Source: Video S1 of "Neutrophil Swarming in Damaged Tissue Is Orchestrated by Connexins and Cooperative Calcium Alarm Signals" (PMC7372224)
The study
The authors wound living, anaesthetised zebrafish larvae (about 3 days old), film the neutrophils, and study how these cells signal and coordinate their movement in damaged tissue.

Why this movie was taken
It is part of the basic description of two wound models. Larvae are Tg(mpx:GFP)i114, with GFP (white) marking neutrophils; here it shows cell position and shape and is not a calcium sensor. No drug or gene knockdown is mentioned. One model is a focal two-photon laser wound at the boundary between the caudal hematopoietic tissue and the ventral fin; the other is a focal mechanical wound in the ventral fin. The clips appear to play one after the other: the first and last frames differ in framing and scale-bar length, but which clip is which is inferred from the caption order. Frames are maximum intensity projections of two-photon z stacks, 30 s apart. The printed clock is min:s from the start of imaging and should be read separately in each clip; mechanical-wound imaging began 15 min after wounding. Scale bar 50 µm.

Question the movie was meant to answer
How do neutrophils behave over time after each type of wound, and does their behaviour differ between the two?

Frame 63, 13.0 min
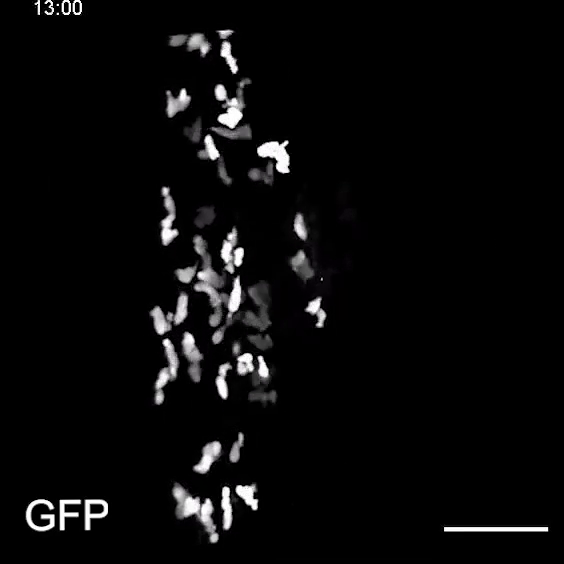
Neutrophils are already migrating into the laser wound, although no dense cluster has formed. The mpx promoter drives GFP in these cells, which crowd into a long band about 60 µm wide, the caudal hematopoietic tissue, a vascular niche where larval neutrophils are made and held. The opening card names the laser model, and an oval of about 44 by 51 µm on the band's fin side marks the wound. Bright neutrophils at its edge lose their signal by 00:30, probably ruptured or bleached by the laser, and specks, perhaps debris, then dot the oval.

A dimmer neutrophil beside them pushes a process into the wound by 03:30 and crawls close to its centre by about 06:30. A second arrives from one lengthwise direction by 09:00. A third comes from the other, covering about 77 µm between 03:30 and 12:30 (8–9 µm/min). Approach from several sides favours a shared wound cue over patrolling. Fin-side reservoir cells begin to shift from about 08:00, while opposite-edge cells barely move.

In other work, damaged tissue releases cues such as hydrogen peroxide, ATP and chemokines, and LTB4 from the first arrivals can recruit more, producing a swarm. The test is whether these scouts are followed by many cells, whether arrivals stay, and whether mechanical wounds do the same.

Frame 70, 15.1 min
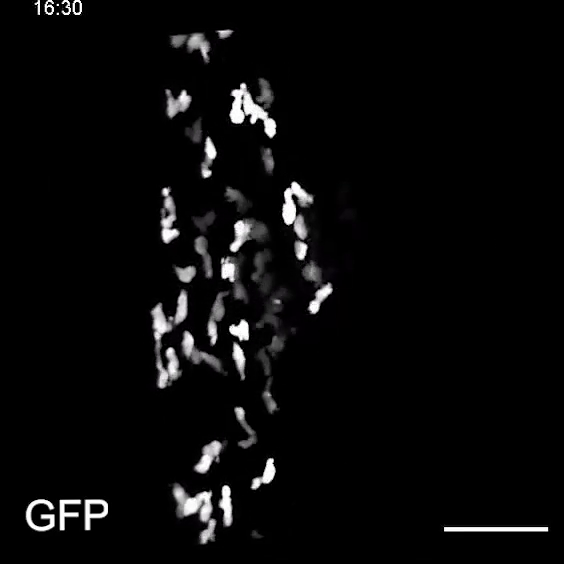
Neutrophils on the fin side of the reservoir keep crawling outward and toward the wound, while those along the opposite edge barely move. The very bright cell or pair at the reservoir's edge travels about 25 µm in 3.5 min by the printed clock, roughly 7 µm/min. It compacts, then extends two arms as it reaches the cells already in the wound, perhaps exploring competing paths.

Another bright cell or group behind it stretches outward, and a neutrophil near the reservoir's other end moves outward in the opposite lengthwise direction. This continued approach from both ends favours a shared local cue from the wound over random patrolling, though vessels or stroma could also channel the cells.

The neutrophils already in the wound reshape and shift only slightly, forming a loose file across it, and the GFP-positive area there rises from about 200 to 300 µm². This is early recruitment; no compact swarm has formed.

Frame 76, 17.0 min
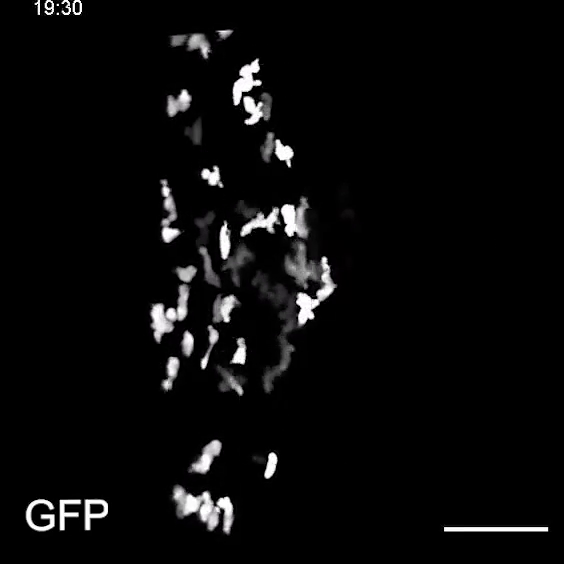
Neutrophils are now gathering inside the marked laser wound, beside the reservoir's middle, and the loose file is closing up there; the GFP-positive area in the wound nearly doubles, from about 300 to 570 µm², in 3 min. Two dimmer cells in the file close on its outermost neutrophil, while a bright cell appears beside it over about 2 min with little sideways travel, so it probably rose from deeper tissue. From farther along the band, a slender neutrophil crawls about 24 µm toward this level (roughly 8 µm/min), and dim cells beside it stretch the same way. From the other end, the bright group's front cell detaches and advances about 13 µm.

Recruitment is selective: the rest of that group stays behind, even extending away, and opposite-edge cells barely move. Cells probably differ in cue exposure, readiness or anchorage to stroma.

The earlier two-armed cell now looks like a compact cell overlapping a dimmer neighbour, and it has nearly stalled. Convergence on the wound favours a local attractant, perhaps relayed by LTB4, but this could still be wound-directed chemotaxis without swarming.

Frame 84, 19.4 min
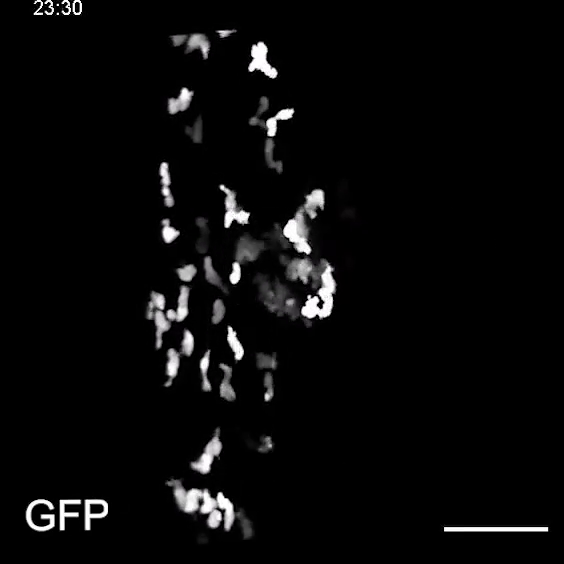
The focus is becoming a real neutrophil cluster, because arrivals are staying. The front cell from the bright group crawls about 20 µm in 2 min by the printed clock and joins the nearer subgroup, dimming once there, perhaps as it moves deeper. An elongated neutrophil at the reservoir's edge draws its trailing body into the same subgroup. That subgroup pushes a lobe toward the other, where the bright cells of the file draw into a tight curve and dim, probably deeper, cells gather beside them.

Inside the reservoir, neutrophils from both lengthwise directions shift toward the focus's level, so the cue probably reaches into the niche. Even so, one bright cell at the far end moves away, while its neighbour only extends an arm finward, and opposite-edge cells stay put.

Retention on arrival fits early swarming, in which clustered cells are known to relay LTB4. A stop signal from damaged tissue could also hold them, and the two subgroups remain distinct.

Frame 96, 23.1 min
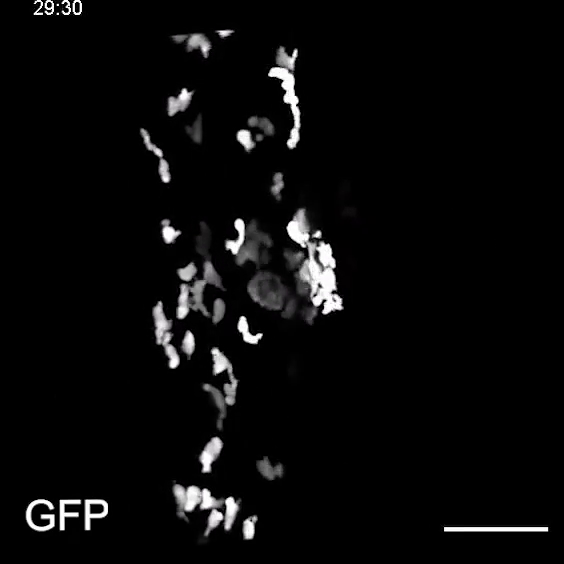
The separate neutrophil subgroups are merging into one cluster, the strongest sign of swarming so far. The subgroup nearer the far end compacts and sends a thin process into the other, whose cells pack into a nearly continuous mass about 50 µm long. Individual outlines are lost, so growth cannot be counted.

Recruitment also continues in dimmer, probably deeper cells. One crawls about 25 µm into the faint cells beside the focus, which tighten into a rounded, ring-like patch about 20 µm across, perhaps several packed neutrophils. Another leaves the bright group at the reservoir's other end and advances about 30 µm (5 µm/min).

At the far end, bright neutrophils meet, then stretch in a 40 µm line toward the cluster, so the moving away I noted there was temporary. Attraction remains incomplete: a bright reservoir cell approaches, then turns back, and an outlying cell re-enters the niche. LTB4 relay would explain the convergence, but a persistent wound cue plus adhesion could too.

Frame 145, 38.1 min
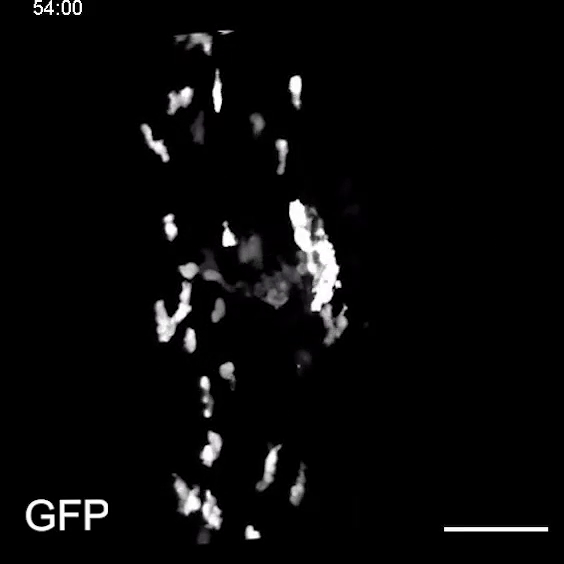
The neutrophil cluster is shifting from rapid recruitment to maintenance. A bright cell from the far-end line covers about 26 µm in the first 4 min by the printed clock (6–7 µm/min), reaches the cluster's near edge, rounds up, and by 42:00 is part of the mass, where it stays. Dimmer neutrophils stretch into the faint patch and merge with it by then too. The patch loses its ring shape and turns knobbly, supporting several packed cells.

After about 42:00 the cluster keeps much the same length, near 55 µm, and approaching cells stall: two at the far end and an elongated one at the other hardly advance in 12 min. The attractant has probably faded or its range shrunk; known brakes include GPCR desensitisation to swarm signals. Retention continues, probably through adhesion or local cues.

Recruitment has not fully stopped, as a dim reservoir cell reaches a thin process toward the patch. At the cluster's other end, dimmer cells now project outward, possibly probing the wound or starting to disperse.

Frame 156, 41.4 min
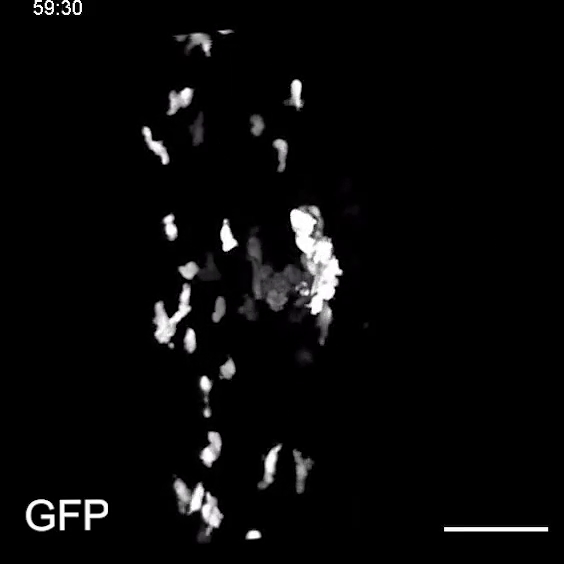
Neutrophil recruitment resumes from inside the reservoir, so the attractant has not simply faded as I suggested. A bright, spindle-shaped neutrophil from the far end runs nearly straight along the niche, covering about 60 µm in 4.5 min by the printed clock (roughly 13 µm/min), and meets a compact cell near the cluster's level. Its speed, slimness and straight path suggest guidance along a vessel or stroma; the two now overlap as one short body, so contact and stacking in depth are indistinguishable.

The dim cell that probed the patch pulls its body free and crawls to the patch's edge, while a neighbour stretches about 30 µm to it. Dim cells and bright specks, perhaps fragments, partly bridge patch and cluster.

The outward-projecting dim cells draw back against the cluster, favouring retention over dispersal. Yet the two far-end neutrophils outside the reservoir remain stalled, so responsiveness probably differs between cells or routes.

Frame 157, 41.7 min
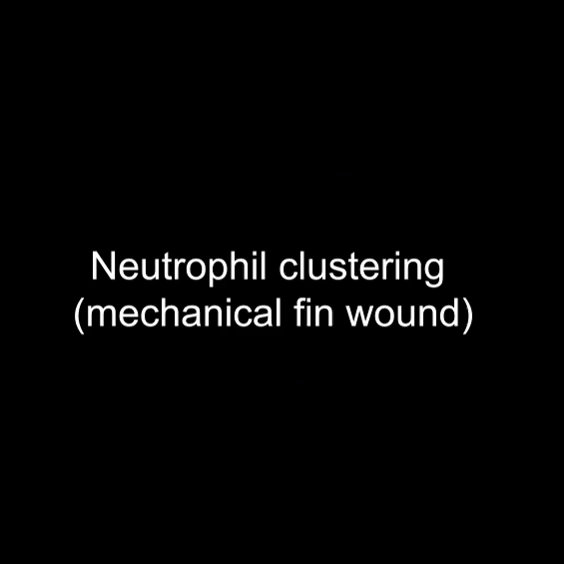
No neutrophil behaviour is visible here: a title card ends the first clip and introduces the mechanical fin wound, so the cells' disappearance is not dispersal. The first clip's own card named the laser wound, so the two models are identified, not inferred.

At 59:30, the last view I have of that larva, the neutrophils still hold a dense cluster within the marked wound, mainly on its fin side, with the dimmer patch on its niche side, while many others remain in the reservoir. That shows sustained but selective recruitment; how the cluster resolves is unknown.

The next larva is a separate experiment with its own clock, which starts 15 min after wounding, so its first responders may already have arrived. A wound within the fin probably makes neutrophils leave the niche and cross more tissue than one at its boundary. The useful comparison is whether they again converge, merge and stay, which would suggest clustering is not peculiar to laser damage.

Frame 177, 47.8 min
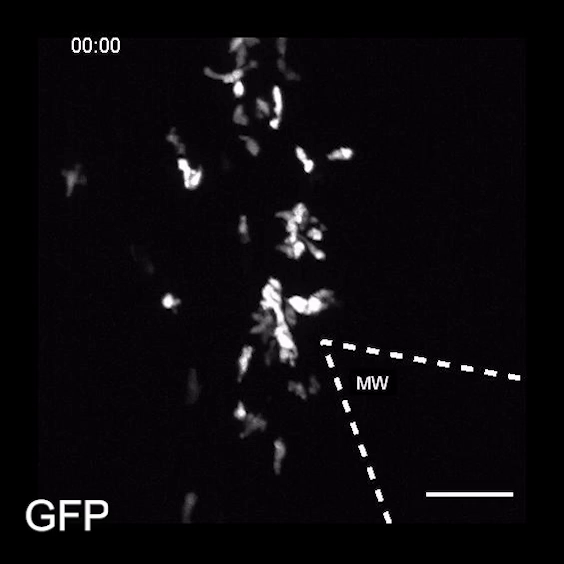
Fifteen minutes after mechanical wounding, this second larva's neutrophils are already grouped on the niche side of the marked wound, but none is visible inside it. A chain about 50 µm long and a neighbouring bright pair or small group lie about 20 µm from the wound's tip. A looser group sits farther along, where a club-shaped neutrophil points its broad end toward the wound, as a polarised cell might.

These could be early responders, since hydrogen peroxide and chemokine cues are known to act within minutes, or ordinary clumps of a reservoir that is itself patchy. A single time point shows neither direction nor arrival. Two bright cells on the fin side, over 100 µm from the tip, could equally be patrolling.

The wound's tip comes close to the niche, so I overestimated the extra tissue these neutrophils must cross, at least to reach its nearest edge. The test is whether the groups move wound-ward, merge and stay, as in the first clip.

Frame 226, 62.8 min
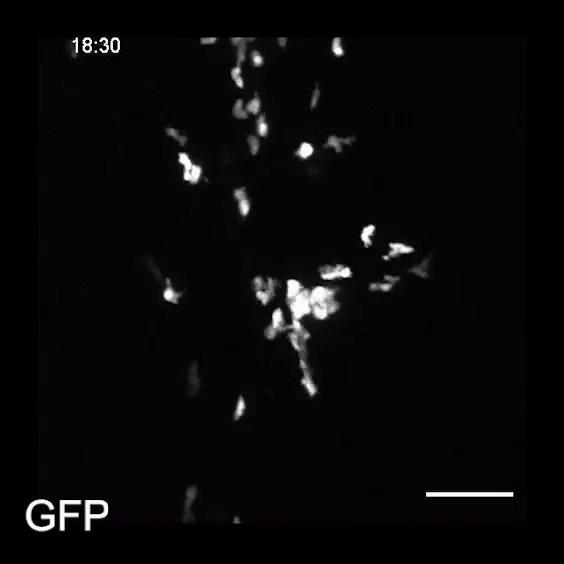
Neutrophils converge quickly after mechanical wounding and pack into a dense cluster beside the wound's tip, so clustering is not peculiar to laser damage. Within about 6 min by the printed clock, the chain and bright pair condense into two tight masses. By 14:30 a dense knot has formed on the niche side, and it persists at 18:30 as two lobes about 30 µm across. The looser group largely empties as its cells stream toward this focus or, apparently, onto the fin. That favours active responders over the static reservoir clumps I considered.

Cells from the other lengthwise direction join too, forming a tail roughly along the wound's nearer margin, which suggests a shared attractant. LTB4 relay fits, but wound cues plus adhesion could also explain it.

Response remains selective: several fin-side neutrophils keep reshaping 35–60 µm from the marked margin without joining the cluster, perhaps searching or following another cue, and opposite-edge cells barely move. After about 10 min, recruitment slows and the cluster mainly compacts and rearranges.

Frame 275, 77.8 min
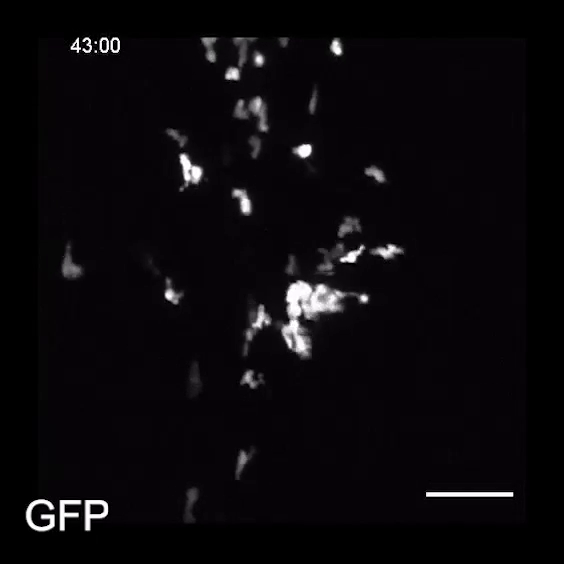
The mechanical-wound cluster persists while its membership turns over, with late arrivals joining and other neutrophils moving at its margin. My note that the fin-side cells were not joining needs correcting: two dimmer ones stretch into a file by 22:30, touch the cluster by about 26:30 and lose their separate outlines in it by 35:00. Two brighter neighbours meet, stay paired until about 35:00, then separate without joining, so contact alone does not commit a neutrophil to the cluster.

The tail draws in by about 20 µm, probably as its cells pack inward. From the same end, a neutrophil quiet until about 31:00 moves nearly 20 µm closer, and another follows at 4–5 µm/min, showing that recruitment cues still act almost an hour after wounding.

From 39:00, dim cells spread from the cluster's fin-side margin and one separates, possibly starting dispersal, although passing cells would look similar. The dense core remains, so retention still dominates, as after laser wounding.

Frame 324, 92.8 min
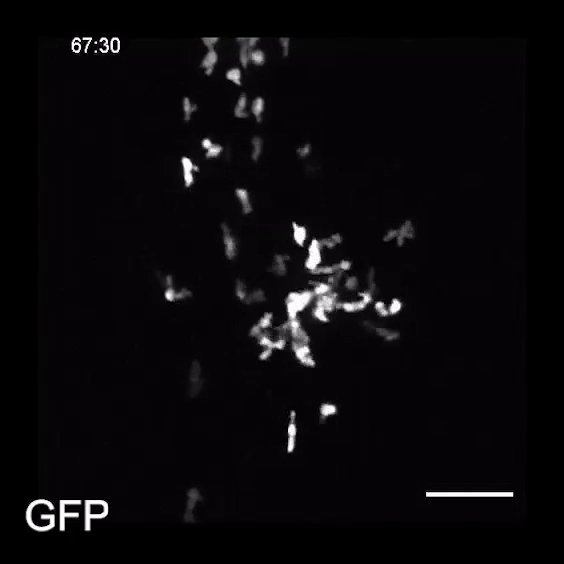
The mechanical-wound cluster is loosening while neutrophils both arrive and leave, so remodelling and exchange overlap about 80 min after injury. The core stays packed as rounded lobes until about 59:30, with cells shuffling along its margins. By 67:30 it has opened into a branched network of elongated, separately visible neutrophils, probably because adhesion or local stop signals are weakening. Two bright cells pull out of its tail: one separates by about 62:30 and halts some 20 µm away, and another leaves near 65:30 and runs about 26 µm along the niche in 2 min. Two cells are not yet resolution.

Recruitment even picks up late. A bright, round neutrophil that held still until 60:00 covers about 50 µm in 5.5 min (9 µm/min) to the cluster's edge, and a second cell from the reservoir follows it in. This suggests a delayed or renewed cue. LTB4 relay is possible, but after zebrafish tail-fin wounds LTB4 loss reduced recruitment at 6 h and not at 3 h (PMC8298094).

My picture of an unresponsive opposite side needs qualifying: what seems to be one dim cell crosses the reservoir toward the cluster, and a long-static opposite-edge pair separates by 67:30. That pair's rounded cell moves along the niche rather than wound-ward, so becoming motile does not guarantee recruitment.

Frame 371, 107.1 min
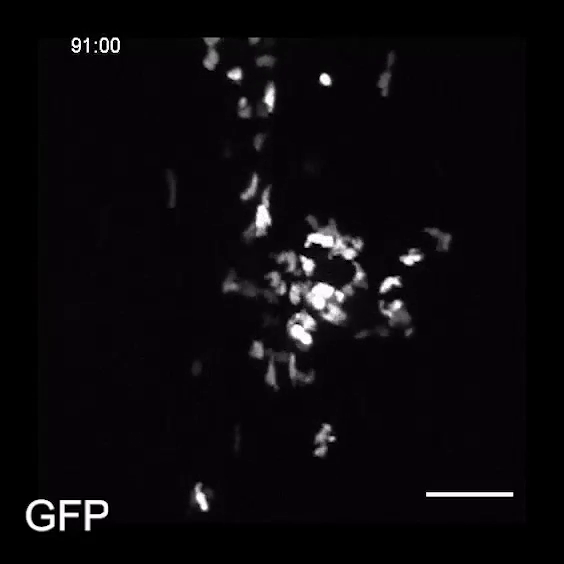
The mechanical-wound cluster keeps remodelling and recruiting rather than steadily dissolving. The loosening I noted at 67:30 was reversible: its neutrophils draw back into a dense, lobed core by 75:30–87:00, then by 91:00 surround a cell-free gap about 20 µm across. The gap may reflect cells rearranging around damaged tissue or unlabelled cells, such as macrophages, but one time point cannot show whether it lasts.

Departure is reversible too. The neutrophil that ran out along the niche gets about 60 µm from the tail by 70:30, turns round and rejoins it by about 77:30, and the halted one is back by about 74:00. Behind them, a newcomer from the same end crawls 65–70 µm to the cluster between 75:30 and 82:00 (about 10 µm/min). Long-static opposite-edge cells also mobilise: one travels about 50 µm into the reservoir from 69:30, away from the wound's level, and another waits until about 82:30, then crosses roughly 35 µm to a file along the fin-side edge.

Exchange also runs outward. A dim fin-side neutrophil travels about 90 µm away, pausing midway, while others form a loose satellite arc. Competing attraction, desensitisation and local retention could together explain this mixed traffic.

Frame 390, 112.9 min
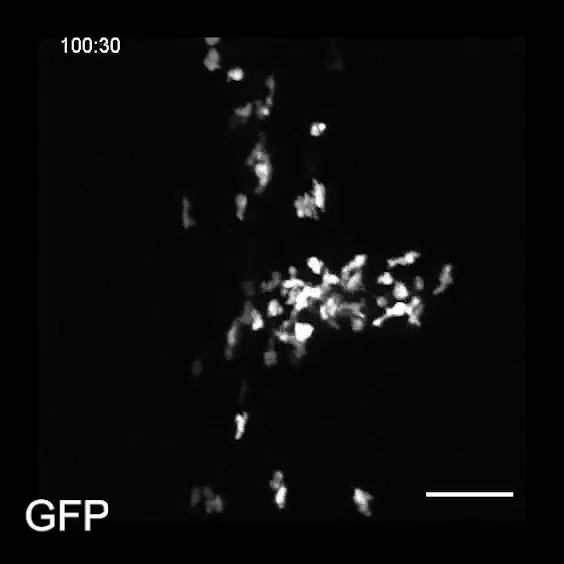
The mechanical-wound cluster changes shape from a lobed core to a loose band of neutrophils reaching about 130 µm from the niche onto the fin. The cell-free gap I noted at 91:00 fills within about 1.5 min as rim cells collapse inward, so it was transient and does not indicate a lasting obstacle. Dim cells briefly bridge core and satellite, and the satellite gains cells. The band perhaps follows the wound, though its outline is no longer marked.

Traffic still runs both ways. A bright reservoir cell crawls nearly 30 µm and joins, while another neutrophil, from the end opposite it, travels about 45 µm wound-ward (5 µm/min). Yet its fin-side neighbour moves about 40 µm away, and a bright cell appears to leave the cluster and pair with a dimmer one outside. Mixed responsiveness, such as receptor desensitisation, or competing cues could explain this.

Clustering thus follows both wounds. The greater turnover here cannot be pinned on wound type, with one larva each and the laser clip ending at 59:30.

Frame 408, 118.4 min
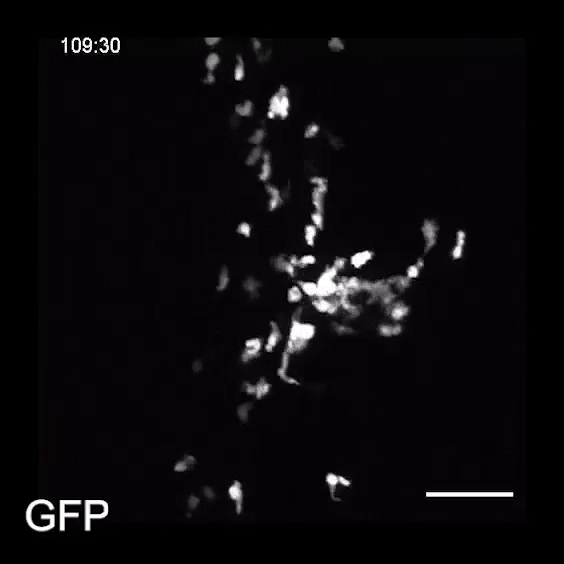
The mechanical-wound cluster pulls its two parts together, then starts to thin at its fin end while neutrophils keep arriving from both ends of the niche. Core and satellite merge into one mass by 102:00–105:00, so their separation was temporary. By 109:30 its brightest cells sit near the niche, and two neutrophils have moved beyond the fin-side edge, one trailing a thin, beaded connection. This may be local dispersal or searching.

Recruitment is still brisk. One neutrophil appears to crawl about 65–70 µm from far along the niche in some 8 min (8–9 µm/min) and reaches a bright, rounded cell that has barely moved, suggesting strong local retention. From the opposite end, cells form a file toward the cluster.

Near that file, another bright neutrophil seems to travel about 50 µm away along the niche as its neighbour moves wound-ward. If their identities did not swap on contact, opposite movement from nearly the same place favours differing responsiveness, perhaps through receptor desensitisation, over one shared gradient.

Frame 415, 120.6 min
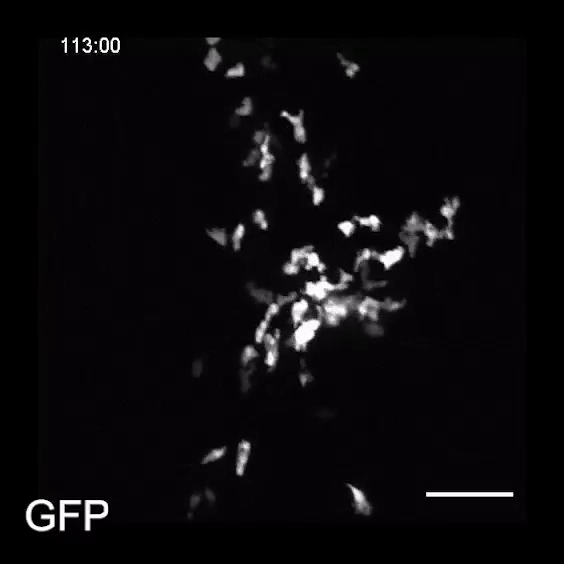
The mechanical-wound cluster is breaking into smaller groups as some neutrophils pull outward, even though others still head toward it. The beaded connection at its fin end was probably one or more stretched neutrophils rather than just a tether: it detaches by 112:00 and draws into the two outlying cells, making a branched group. A bright neutrophil at the cluster's edge elongates to about 25 µm, advances roughly 20 µm toward that group, then backs up slightly.

Niche recruitment also partly bypasses the core. From the file at one end, two neutrophils veer onto the fin, one apparently covering 35 µm (about 10 µm/min), and meet outside the cluster. This suggests a second focus of attraction, perhaps local LTB4, though tissue guidance could explain it. From the other end, cells draw closer and the late arrival's long tail retracts beside the bright, rounded cell.

The core opens into separately visible cells, but it has loosened and repacked before, so this is local redistribution rather than proven resolution.

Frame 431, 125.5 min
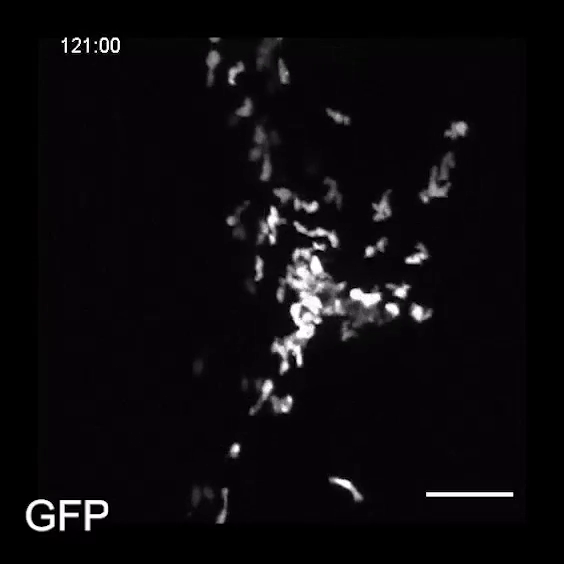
The mechanical-wound cluster is redistributing: its core repacks toward the niche while neutrophils scatter on the fin side. Around 117:00–118:30 its cells gather into a dense fin-side mass. By 121:00 the tightest packing is a column about 70 µm long beside the niche, with bright cells loosening at its fin end, so attraction or adhesion probably shifted locally.

The outlying branched group breaks into individual neutrophils. One ends about 45 µm farther off while another turns partly back, which looks more like searching than coordinated retreat. The pair that met outside the cluster appears to crawl into it by about 117:00, weakening my idea of a second focus; it was more likely a stopover.

Recruitment persists from both ends. One file closes on the core, and from the other end a neutrophil advances nearly 40 µm (about 5 µm/min) with others behind it. The long-held rounded cell loses its distinct shape in the column after 118:30, so its retention was perhaps reversible. Overall, resolution remains unproven.

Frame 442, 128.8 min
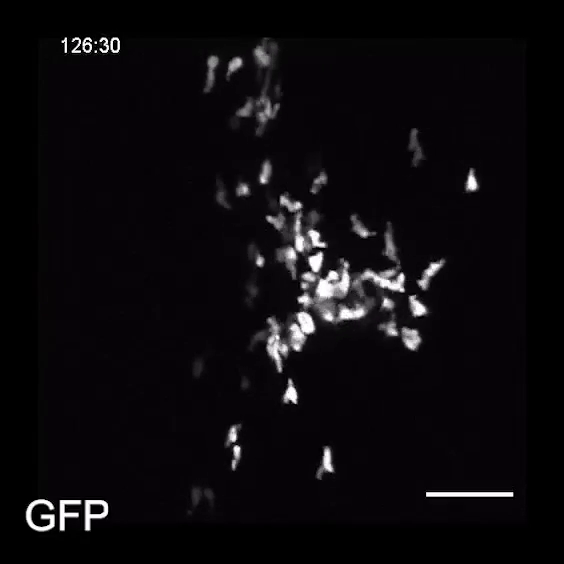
Neutrophils that had scattered onto the fin are turning back, which supports searching over retreat and suggests the cluster still attracts them, or does so again. One crawls about 50 µm in 5.5 min by the printed clock (9 µm/min) to just outside the fin end; another nearby stretches a process inward and links with the mass. A dim fin-side cell nearer the niche also advances about 40 µm. Renewed LTB4 release could turn several cells at once, but a persistent wound cue would also serve.

The column beside the niche proves short-lived: it breaks up as the densest packing shifts fin-ward by roughly 15–20 µm. The fin-end cells bunch by about 123:00, then separate by 126:30 while staying close, so adhesion between them is probably brief.

Niche supply continues at one end, where a neutrophil advances about 30 µm to a nearly still cell and another reaches the cluster. The focus is mobile, and resolution still isn't evident.

